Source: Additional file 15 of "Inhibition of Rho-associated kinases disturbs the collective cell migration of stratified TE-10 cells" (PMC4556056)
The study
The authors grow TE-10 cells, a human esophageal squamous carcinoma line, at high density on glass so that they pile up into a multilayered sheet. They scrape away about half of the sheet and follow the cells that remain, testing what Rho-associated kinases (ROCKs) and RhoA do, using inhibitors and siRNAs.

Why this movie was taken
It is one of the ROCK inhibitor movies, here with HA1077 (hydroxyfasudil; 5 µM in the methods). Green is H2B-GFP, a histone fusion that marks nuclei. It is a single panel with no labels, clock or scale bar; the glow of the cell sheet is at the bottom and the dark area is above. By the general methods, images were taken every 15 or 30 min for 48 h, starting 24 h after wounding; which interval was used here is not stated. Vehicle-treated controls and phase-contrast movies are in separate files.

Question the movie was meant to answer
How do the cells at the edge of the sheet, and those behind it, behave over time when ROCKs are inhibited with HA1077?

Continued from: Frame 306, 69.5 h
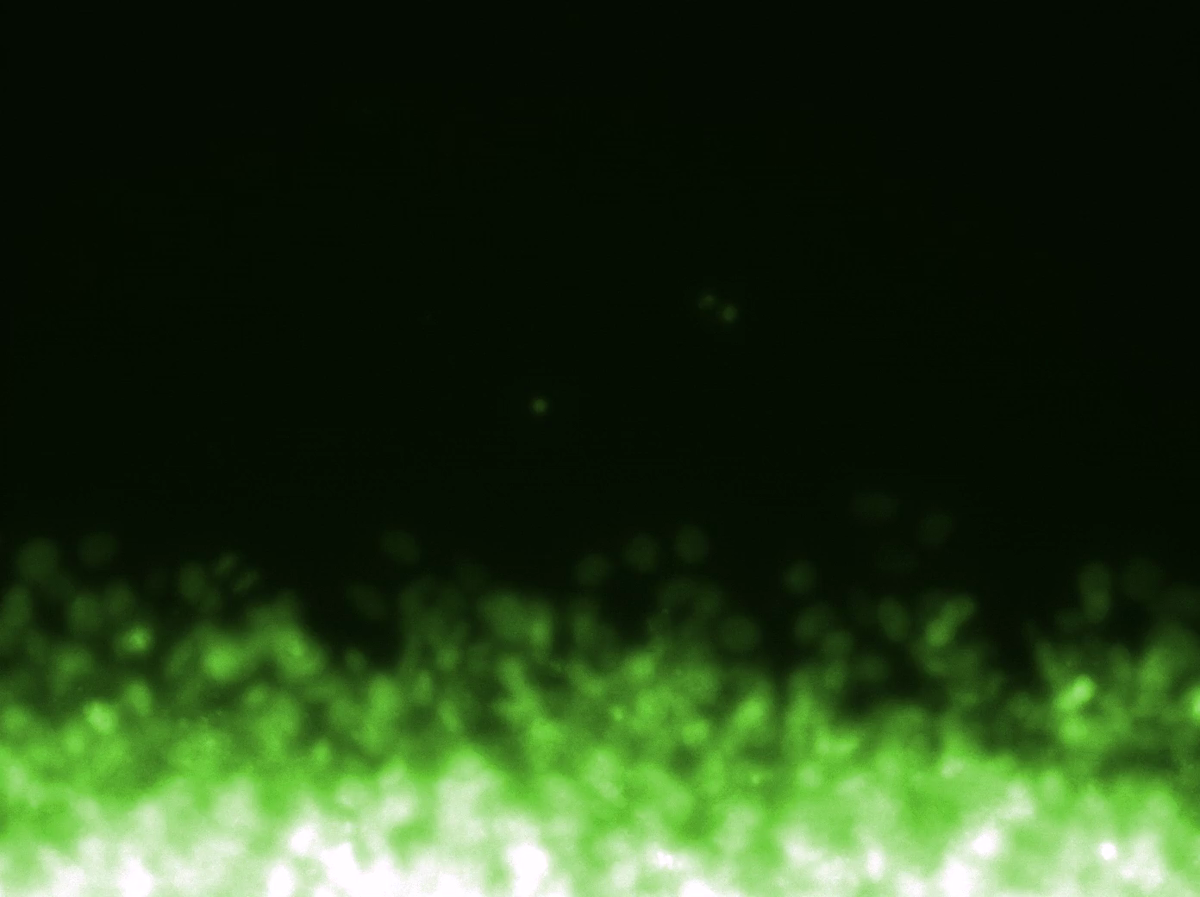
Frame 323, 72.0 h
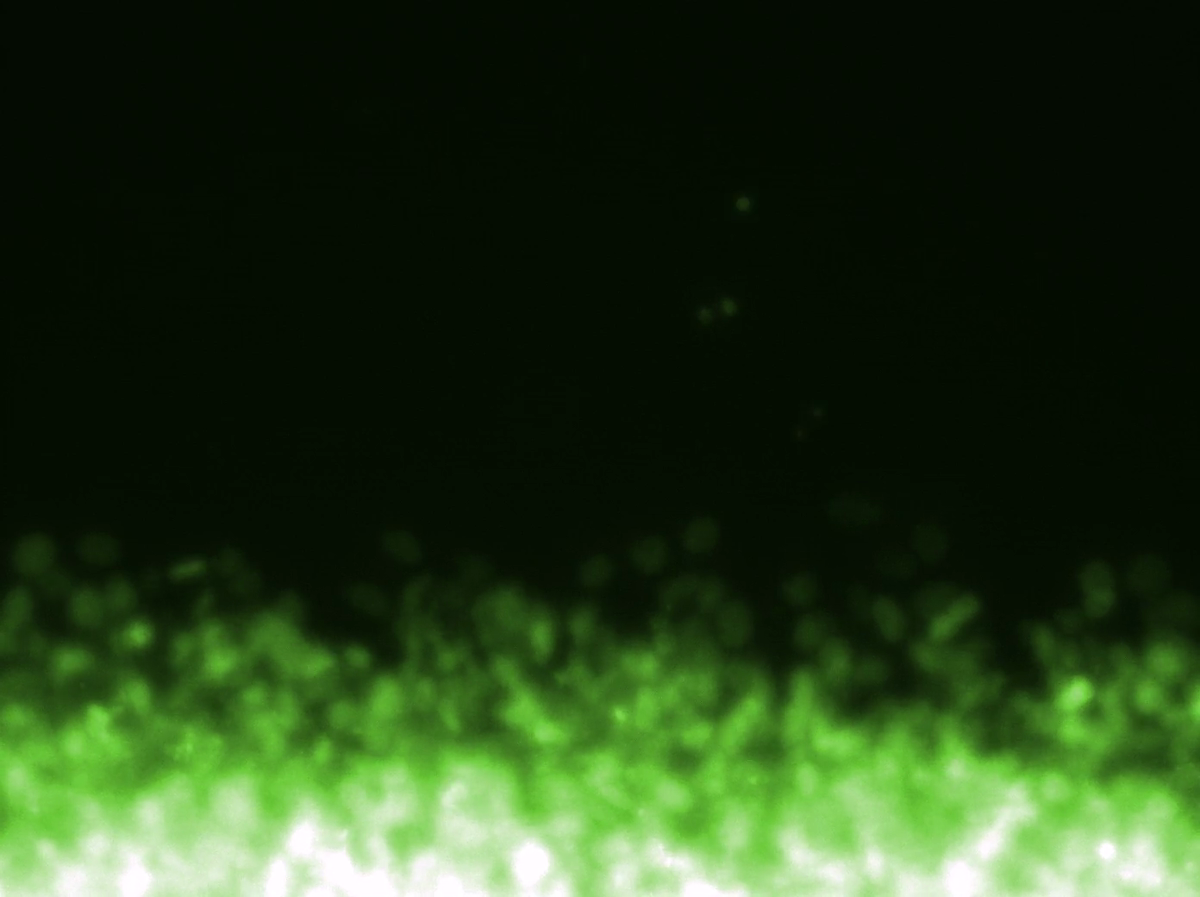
Margin cells keep dividing up to the end of the recording, while the front gains almost no ground. The paired anaphase bars lose their compact outlines by 70.4 h and give way to dim nuclear signal, as expected when chromatin decondenses at mitotic exit. Beside them, a round nucleus is replaced at 71.6 h by a bright plate nearly parallel to the front. The plate persists to 72.0 h without separating, so it is probably in metaphase. Farther back, near the opposite end of the margin, a plate lying parallel to the front appears at about 70.1 h. By 70.9 h it is replaced by a shorter outer bar and a dimmer inner body, and by 71.6 h two separate rounded nuclei lie along the outward axis, so this cell passes from metaphase to mitotic exit in under two hours.

The foremost nucleus slides sideways by roughly half a diameter and its neighbour settles slightly back, while middle-margin cells creep obliquely outward and deep landmarks hold still. Over 48 h under HA1077, the margin has loosened, exchanged neighbours and divided, but spread only slowly and without wholesale scattering; ROCK's contribution still needs the control. The distant speck travels several nuclear diameters in two hours, so it is drifting debris.

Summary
This stratified TE-10 sheet spreads slowly, apparently by unstacking as well as by crawling. In epithelia generally, edge protrusions pull forward while ROCK-driven myosin II retracts rears and tensions junctions; HA1077 should weaken that contraction. H2B-GFP reports nuclei only, so these forces are inferred.

At 24 h the sheet was a dense pile with a few dim nuclei ahead. From 26.5 to 44 h margin cells exchanged places, moved largely sideways and became separately visible as the bulge opened, probably because stacked cells slid apart. From 44 to 51 h several edge cells moved outward while deep landmarks stayed nearly still. From about 55 h margin cells entered mitosis, and by 67.9 h the three leading forward cells had each separated their chromosomes. Over 48 h the nuclear front gained only about one and a half to two nuclear diameters, and the foremost limit less than one.

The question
With HA1077, edge cells stay motile but often turn and slide along the front (36.2, 44.0, 57.2 h), holding an outward heading only at times (47.0–51.1 h). The cells behind loosen and fill the space behind the foremost nuclei, while nuclei deep in the pile hardly move. The sheet neither scatters nor streams. In two vehicle-control movies of the same marker, the front advances roughly five to eight nuclear diameters in the same time, so spreading here is several-fold slower. That fits ROCK supporting the advance, as in A-431 carcinoma cells and keratinocytes, where ROCK blockade reduced migration [PMC6934852]. The comparison is between single fields with differently shaped fronts, and HA1077 can hit other kinases. Deep-layer glow, small stage shifts and unlabelled cytoplasm still hide followers' movements and junctions.

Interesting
1. Clear margin mitoses appear only after about 55 h: at least a dozen separate sisters and several more are probable. Thinning may release cells from crowding; stretch can promote mitosis through Piezo1 [PMC10530101]. Vehicle movies show edge mitoses by about 33 h, so edge division is not specific to HA1077; glow may hide earlier ones here. FUCCI, EdU and YAP staining against distance from the edge, with and without HA1077, would test this.

2. The farthest early nucleus does not lead; the margin catches up with it. In the companion phase-contrast movie of this field, its cell sends a broad protrusion several nuclear diameters ahead, joined by a thin neck, yet the nucleus does not follow, and the front piece separates near 55 h. This looks like protrusion without effective pulling of the cell body, but it is one cell. Traction force microscopy and inhibitor washout would test it.

3. Nuclei beside the notch drew into a ring around a nucleus-poor gap at 44 h, which opened toward the glass by 47 h. This could reflect weakened junctional tension or simply stretched cytoplasm. Confidence is low. Membrane and E-cadherin reporters and laser ablation of junctions would distinguish these.

